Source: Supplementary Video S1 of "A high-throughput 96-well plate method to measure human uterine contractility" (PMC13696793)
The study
The authors cut myometrium (uterine smooth muscle) from hysterectomy samples of non-pregnant women into millimetre-sized fragments (1 mm thick slices), put one in each well of a U-bottom 96-well plate, and film the whole plate to follow the projected area of every fragment over time, before and after adding drugs or hormones.

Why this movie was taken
It shows a whole plate as recorded by the method, apparently at baseline with no drug added (the file does not say so; the patient is not given). Transmitted light from an LED panel, monochrome camera, no stain or fluorescent marker: fragments are dark, wells pale grey. Rows A–H, columns 1–12. Medium at 37 °C under 95% O2, 5% CO2. The stated acquisition rate is 0.5 frames per second; the printed clock (apparently minutes:seconds) runs from 00:01 to 19:57. Plate about 12 × 8 cm; no scale bar.

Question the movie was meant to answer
Does the shape or area of the fragments change over time without treatment, in which wells, and with what timing?

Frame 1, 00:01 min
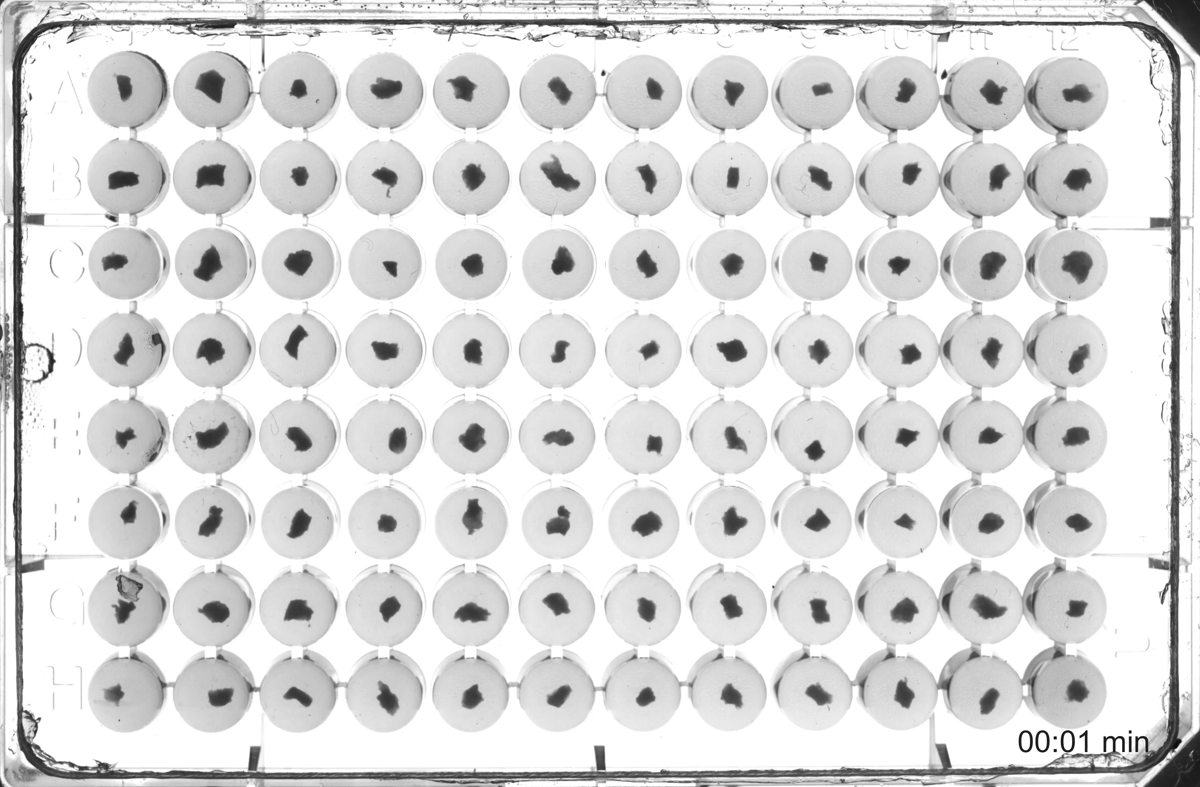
Each well holds a small piece of human myometrium: bundles of uterine smooth muscle cells in a collagen-rich matrix, with cut vessels and nerves among them. In myometrium generally, spontaneous depolarisations trigger action potentials that open L-type calcium channels. Calcium-calmodulin then activates myosin light chain kinase and the cells shorten, while gap junctions spread excitation so a bundle contracts together. Repolarisation, calcium removal and myosin phosphatase allow relaxation. This rhythm is myogenic, so an excised fragment can keep it in warm, oxygenated medium, without circulating hormones or central nervous input. Because the fragments are apparently free rather than held under tension, shortening should pull in their outlines and reduce projected area, followed by re-expansion. The test is which of these electrically separate fragments do this untreated, and when.

At 00:01 the tissue sits as dense, light-blocking pieces, one per well. They range from large (A2, C12) to very small (C4), with angular cut edges, and B4 trails a thin strand, probably loose connective tissue or a frayed bundle. Such differences likely reflect cutting and variable muscle content and fibre direction, so a compact shape does not prove contraction. One frame cannot separate contracted from relaxed or inactive tissue; each fragment must serve as its own reference.

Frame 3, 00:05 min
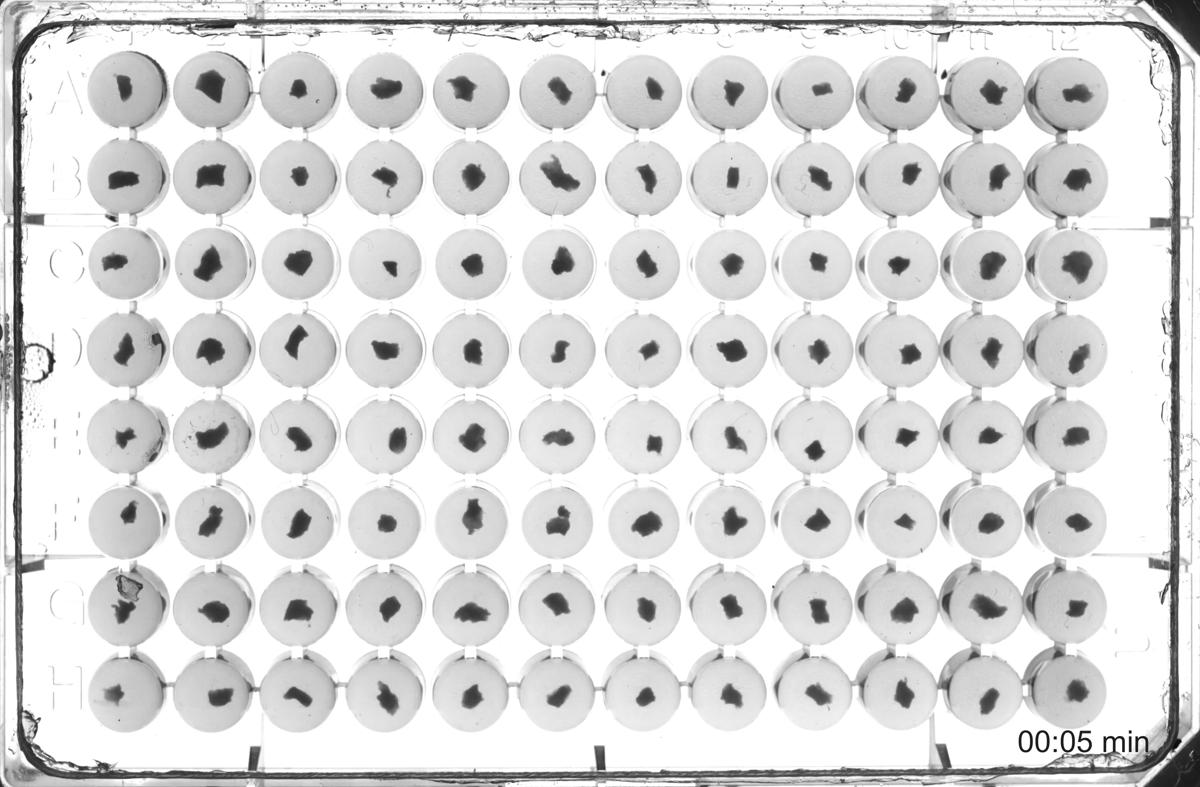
A few myometrial fragments are already moving slightly over these four seconds, while most hold their outlines. D4 and C9 draw in a little along their edges, G9 and A7 shift in posture, and B1 begins to tilt from its flat form. Each change is small, but it exceeds the slight variation of resting pieces. The frayed strand of B4, the bent piece in E8 and the elongated G11 keep their form.

This fits muscle caught at different points of its own cycle. In human myometrium generally, calcium rises set off by spontaneous action potentials trigger contraction (PMC4503816), and myosin phosphorylation and slow cross-bridge cycling then spread shortening over tens of seconds. Four seconds would therefore show only a sliver of a contraction or relaxation. The quiet outlines could be resting, holding a contraction with little further shortening, or recovering too slowly to see. Movement in only a few separate wells argues against one plate-wide stimulus.

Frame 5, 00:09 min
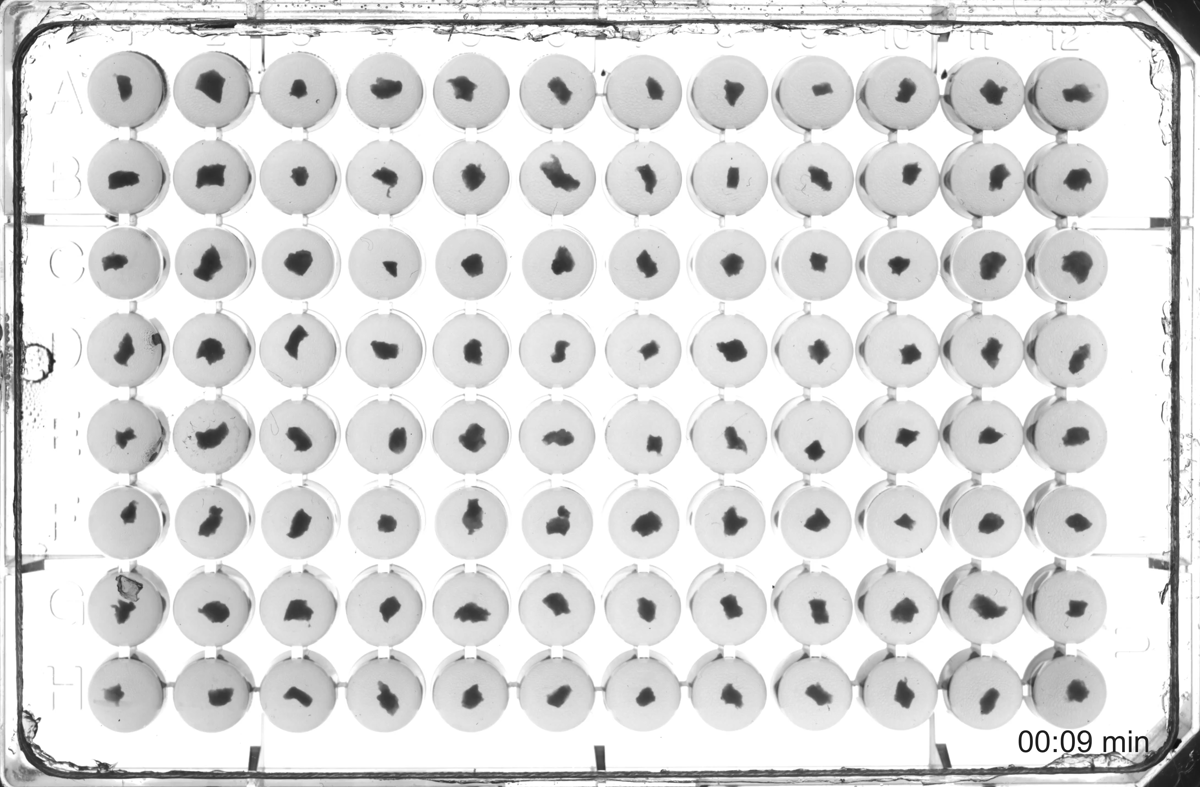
Slow shape change continues in the same few fragments, and F9 now joins them. From 00:05 to 00:09 D4 keeps drawing in along one edge, A7 and G9 go on shifting, and F9 changes posture as its points move. B1 tilts a little further. The bent tail of E8 and the elongated G11 show no clear pull.

Change that carries on in one direction from the previous seconds fits contraction or relaxation better than random jitter. In D4 the shrinking outline suggests shortening: calcium entry has probably led to myosin phosphorylation, and attached cross-bridges are pulling the edge inward over several seconds. F9 starts later than D4, as expected if each piece is excited on its own.

The other fragments could be between bursts of action potentials, or holding tone. Outline alone cannot separate these states over eight seconds, and a later re-expansion in the same well is still needed to confirm a contraction.

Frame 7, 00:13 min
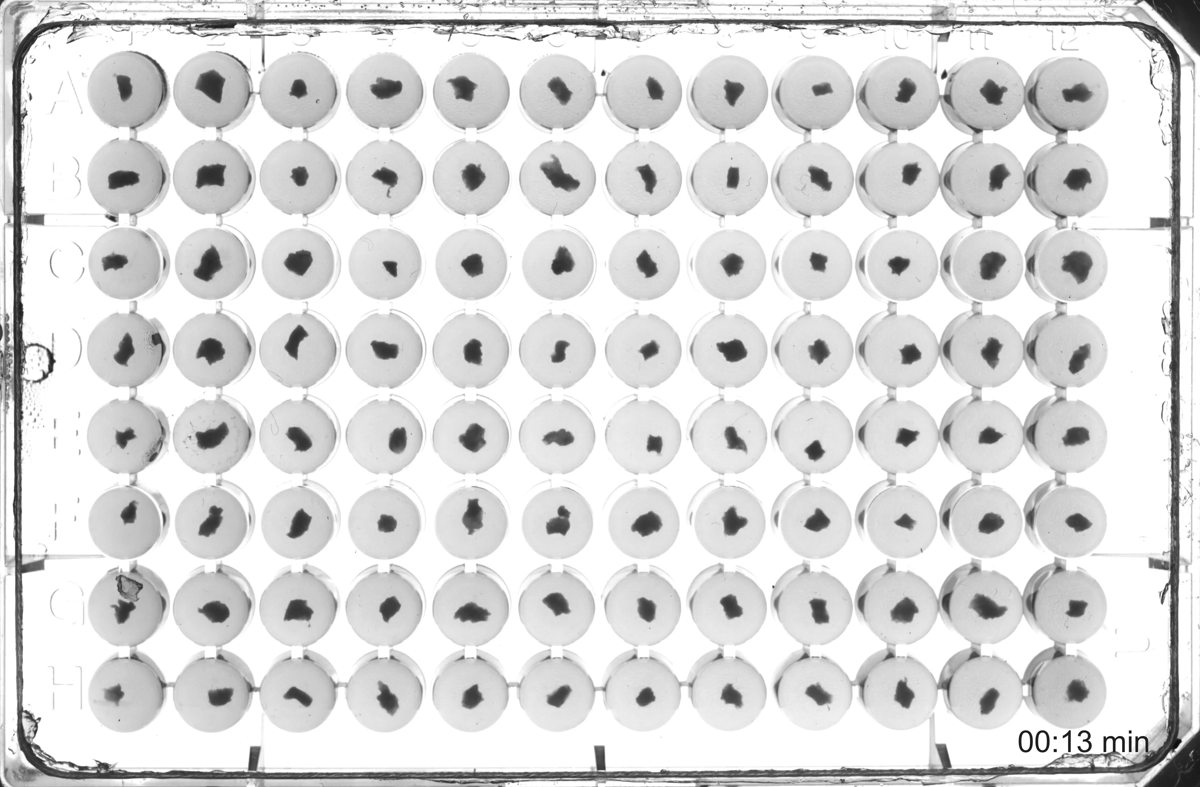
A12 begins to contract by 00:13, adding another fragment to the few that are moving. Its body and frayed edge start to lift and draw in, probably because a burst of action potentials has just admitted calcium. G9 narrows a little further, F10 starts to change at its points, and A7 and B1 keep shifting. D4 has nearly stopped, so its quick phase of shortening may be ending.

Over the first twelve seconds about twenty of the 96 fragments show some change above resting variation, most of it too small to catch by eye. They start and stop at different moments. This fits electrically separate pieces that each pace themselves, with a minority rising into or falling out of a contraction at any time. C10, E8, D3 and most others show little clear change yet, but twelve seconds is short against a uterine cycle and does not mark them as inactive.

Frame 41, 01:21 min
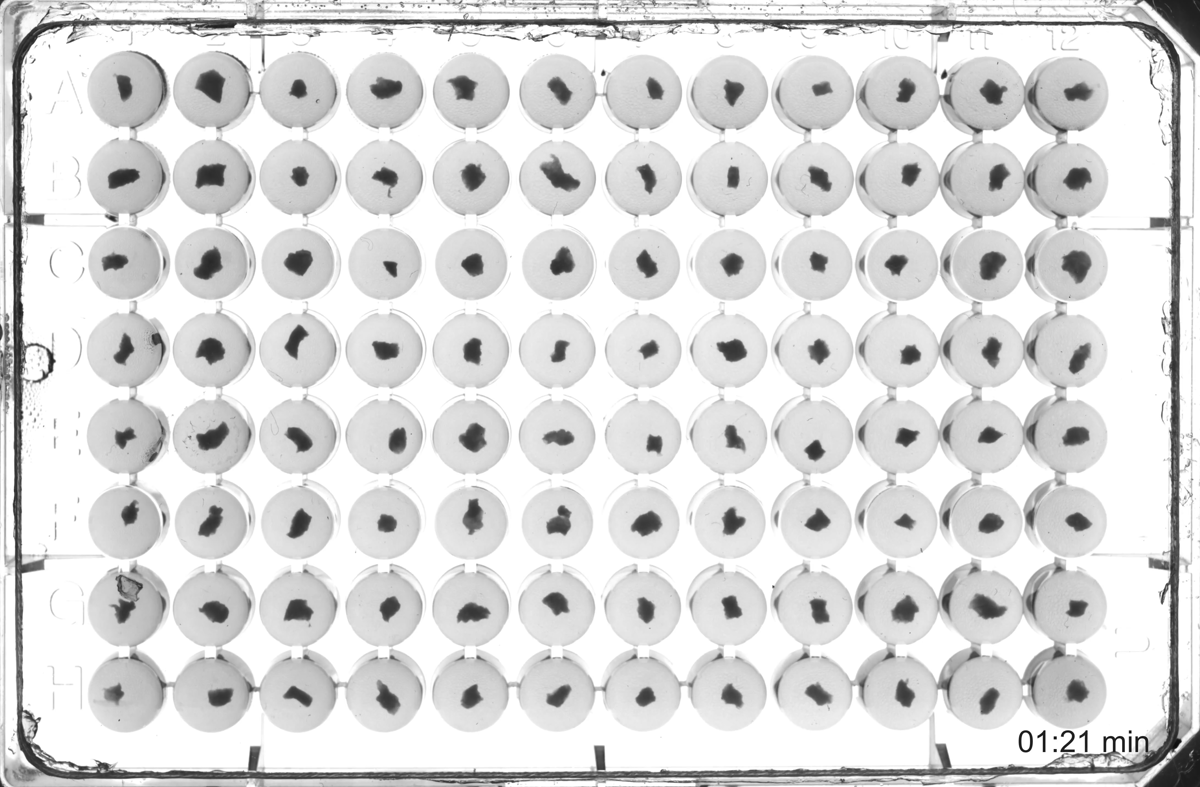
Roughly a third of the myometrial fragments start a contraction in this interval, each at its own moment. F8 begins to pull in at about 00:45 and has lost about 8% of its projected area by 01:21, with slimmer side projections. E8 follows near 00:55: its body rises upright and its bent tail draws in. E11 starts near 01:00 and its pointed end shortens. D1 narrows strongly from about the same time.

C10 does the opposite. It was compact at the start and re-expands by about 10% from about 00:20, so it was probably already contracted at 00:01. As calcium falls and myosin is dephosphorylated, cross-bridges let go and recoil of the matrix probably reopens it.

The shortening takes tens of seconds, as expected of smooth muscle, and oblique or uneven fibres would bend a free piece as well as shrink it. G11 still holds its shape. The scattered timing argues against one plate-wide stimulus. Re-expansion in the wells now drawn in is the next test.

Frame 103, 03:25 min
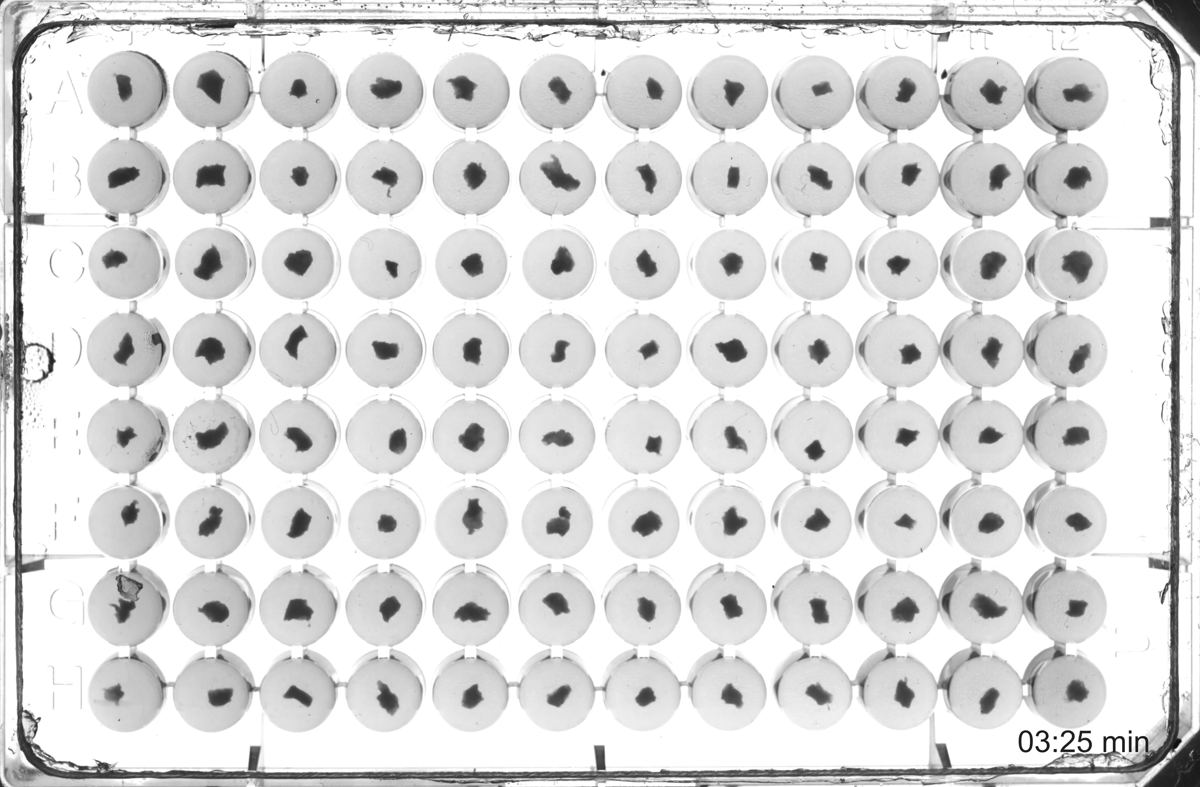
More than half of the fragments start a contraction here, while those that shortened earlier re-expand. E8 is most drawn in near 01:30, then its tail swings back out. F8 regains nearly all of its lost area, and E11's end extends again. This reversal favours contraction over settling in all three.

D3 curls from about 02:15, loses about 10% of its area by 03:00 and is partly open again by 03:25. G11 tucks its broad end in over the same period and then extends it. C1 pulls in from about 01:35 and does not return to its old position, so contraction probably made it slip. C10 stays open until about 03:20, then starts to draw in quickly.

In smooth muscle generally, relaxation follows as the membrane repolarises, calcium is pumped out or into stores, and myosin phosphatase acts. With no load to stretch these pieces, elastic recoil of the collagen matrix probably restores their shape. The timings differ from well to well.

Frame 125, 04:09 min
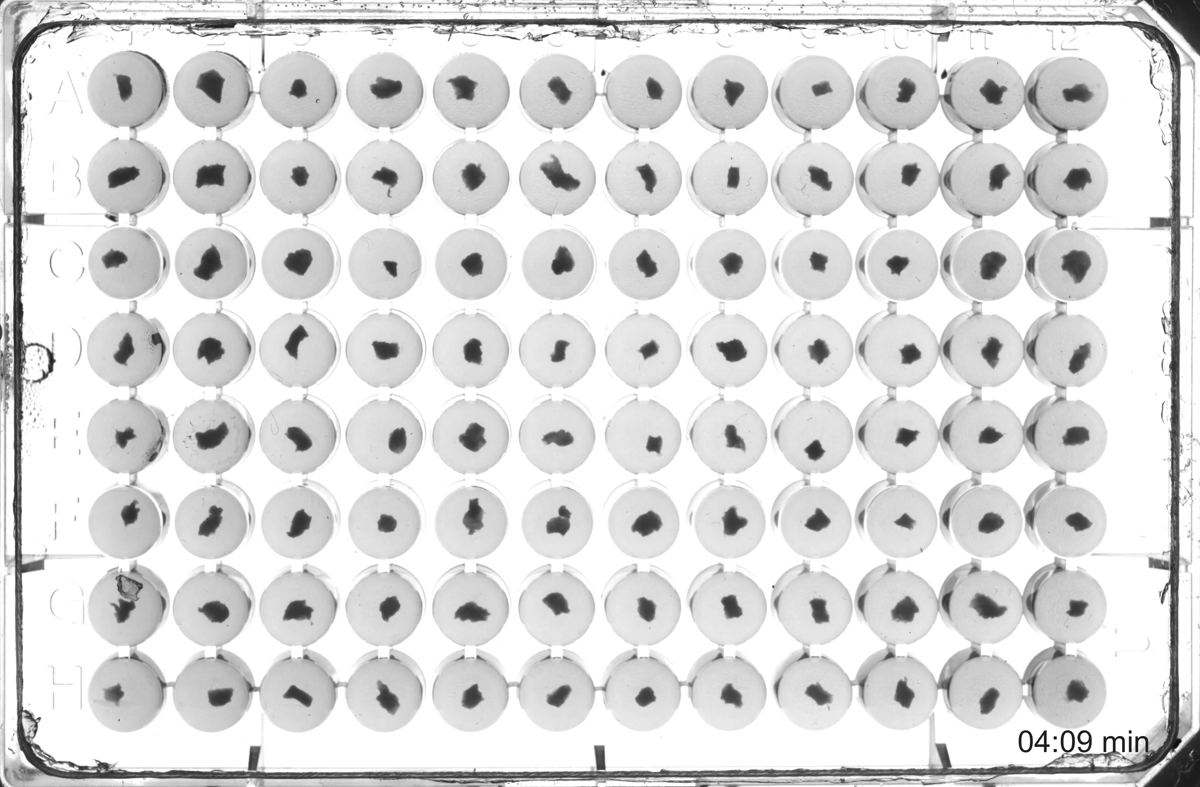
E8 contracts a second time, which strengthens the case that it holds rhythmically active muscle. Its tail is out at 03:33, then draws in mostly between about 03:40 and 04:09, with the body upright again. This second pull begins about two and three-quarter minutes after the first, a rough guide to its cycle.

C10 completes its draw-in, becoming most compact near 03:53, and has just started to reopen at 04:09. G3 lowers and narrows from about 03:35, losing about 7% of its area, a clear contraction rather than a slight outline change. D2 and G8 also begin to draw in, while D3 and G11 go on slowly re-expanding. F8 stays broad.

About one fragment in six starts a contraction in these 44 seconds. The quick pull suggests that a burst of action potentials renews calcium entry and myosin phosphorylation; attached cross-bridges could then hold the shape. Neighbours in opposite phases point to independent pacing.

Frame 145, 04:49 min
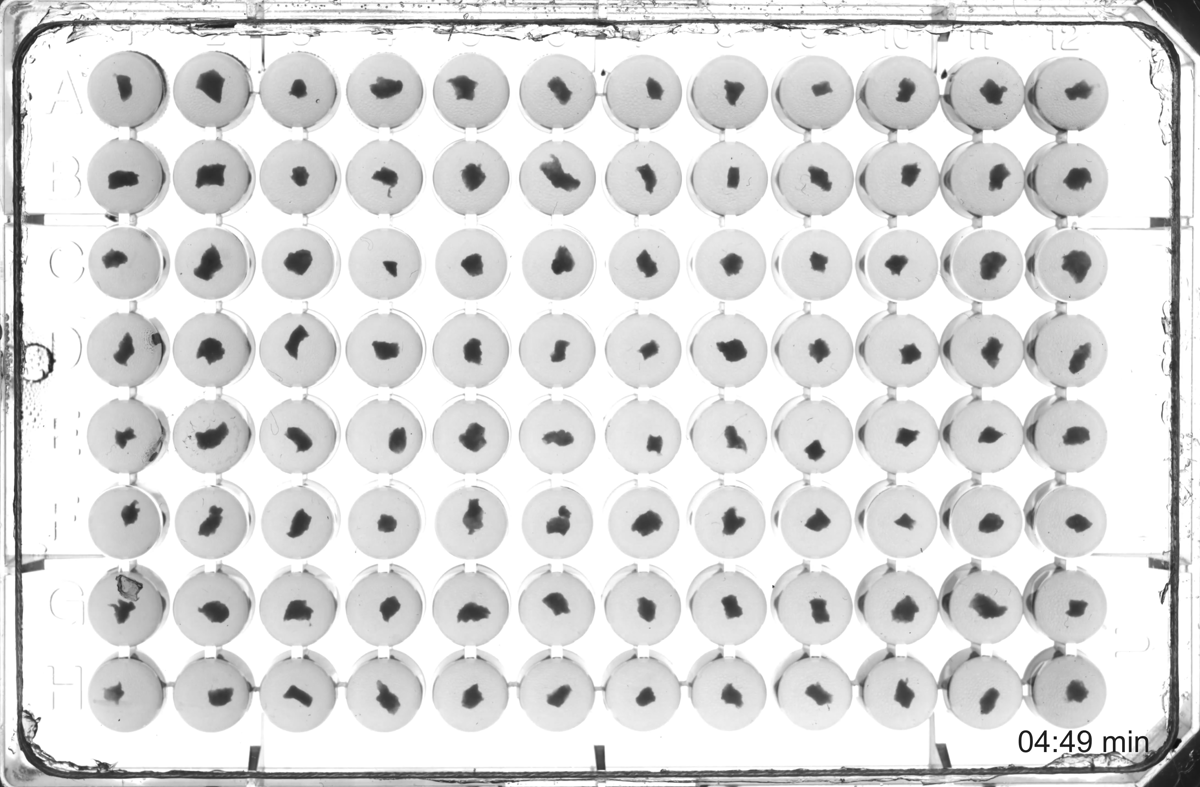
E8 and C10 now relax while F8, E11, B1 and G5 contract, so the plate holds fragments in opposite phases. E8's tail swings outward again and its body leans. C10 regains about half of its lost area, confirming its draw-in near 03:25 as a contraction that reverses.

F8 pulls in for a second time from about 04:30, nearly four minutes after its first contraction, and E11 repeats its own after a little over three and a half. B1 levels quickly from a tilted to a flat rectangle, and G5 lifts its jagged ends; both are probably contractions that turn or curl the free piece. G3 reaches its most drawn-in shape near 04:31.

The slow release in E8 contrasts with its quicker pull, probably because calcium must be cleared and myosin dephosphorylated before cross-bridges let go and the matrix recoils. G11 is still extending slowly after its contraction. Repeats in several wells make rhythmic, independently paced activity likely.

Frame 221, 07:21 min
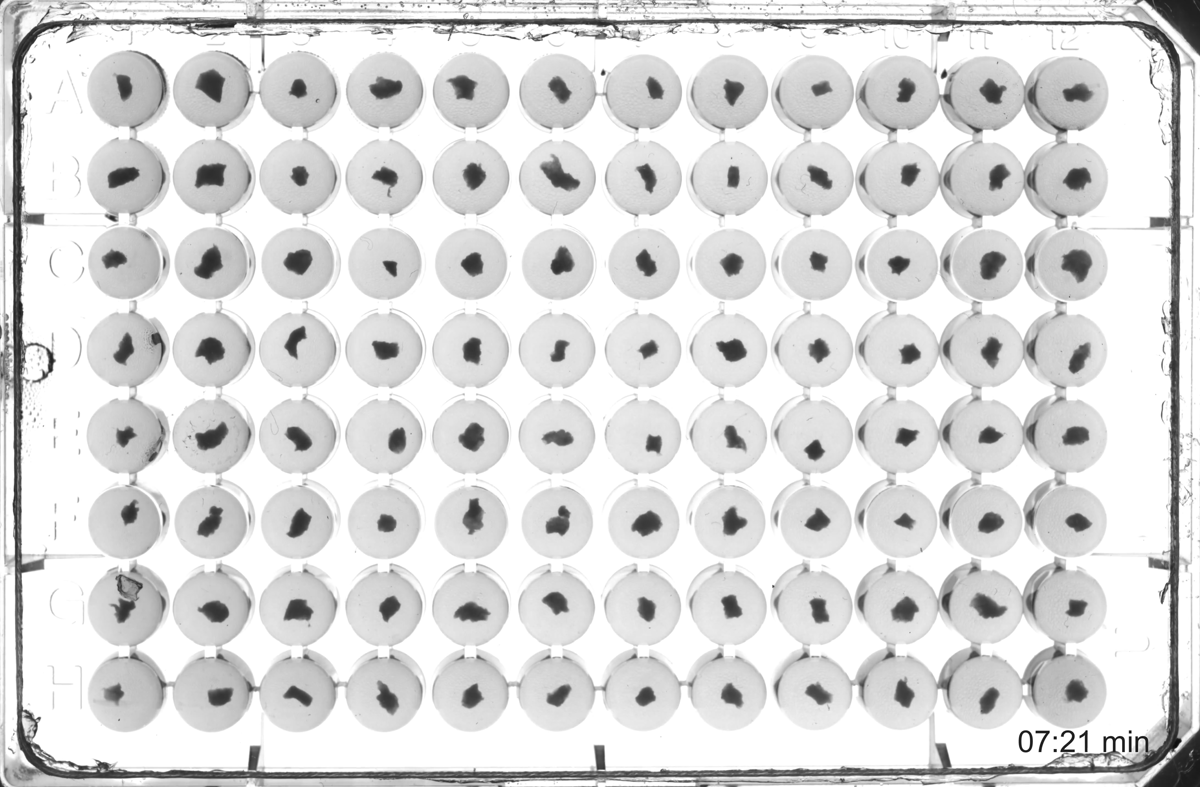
About two-thirds of the fragments start a contraction in this interval, many of them repeating one seen before. E8 contracts a third time: its tail draws in from about 06:20, is most tucked near 06:57 and is easing out by 07:21. Its onsets remain a little over two and a half minutes apart, so its rhythm is continuing.

C10 re-expands, then pulls into its flat star again from about 06:55, some three and a half minutes after its previous onset. D3 curls from about 06:45, four and a half minutes after its first curl. Calcium-driven shortening on one side of a free strip, where muscle is more active or better aligned, would bend it this way. H3 bends into a hook from about 04:50 and has largely straightened by 07:21. F1 draws in strongly near 05:00, and G11 tucks its end again near 06:15.

B1 tilts slowly back, which looks like its relaxation. Regular repeats with different periods fit pacing within each piece.

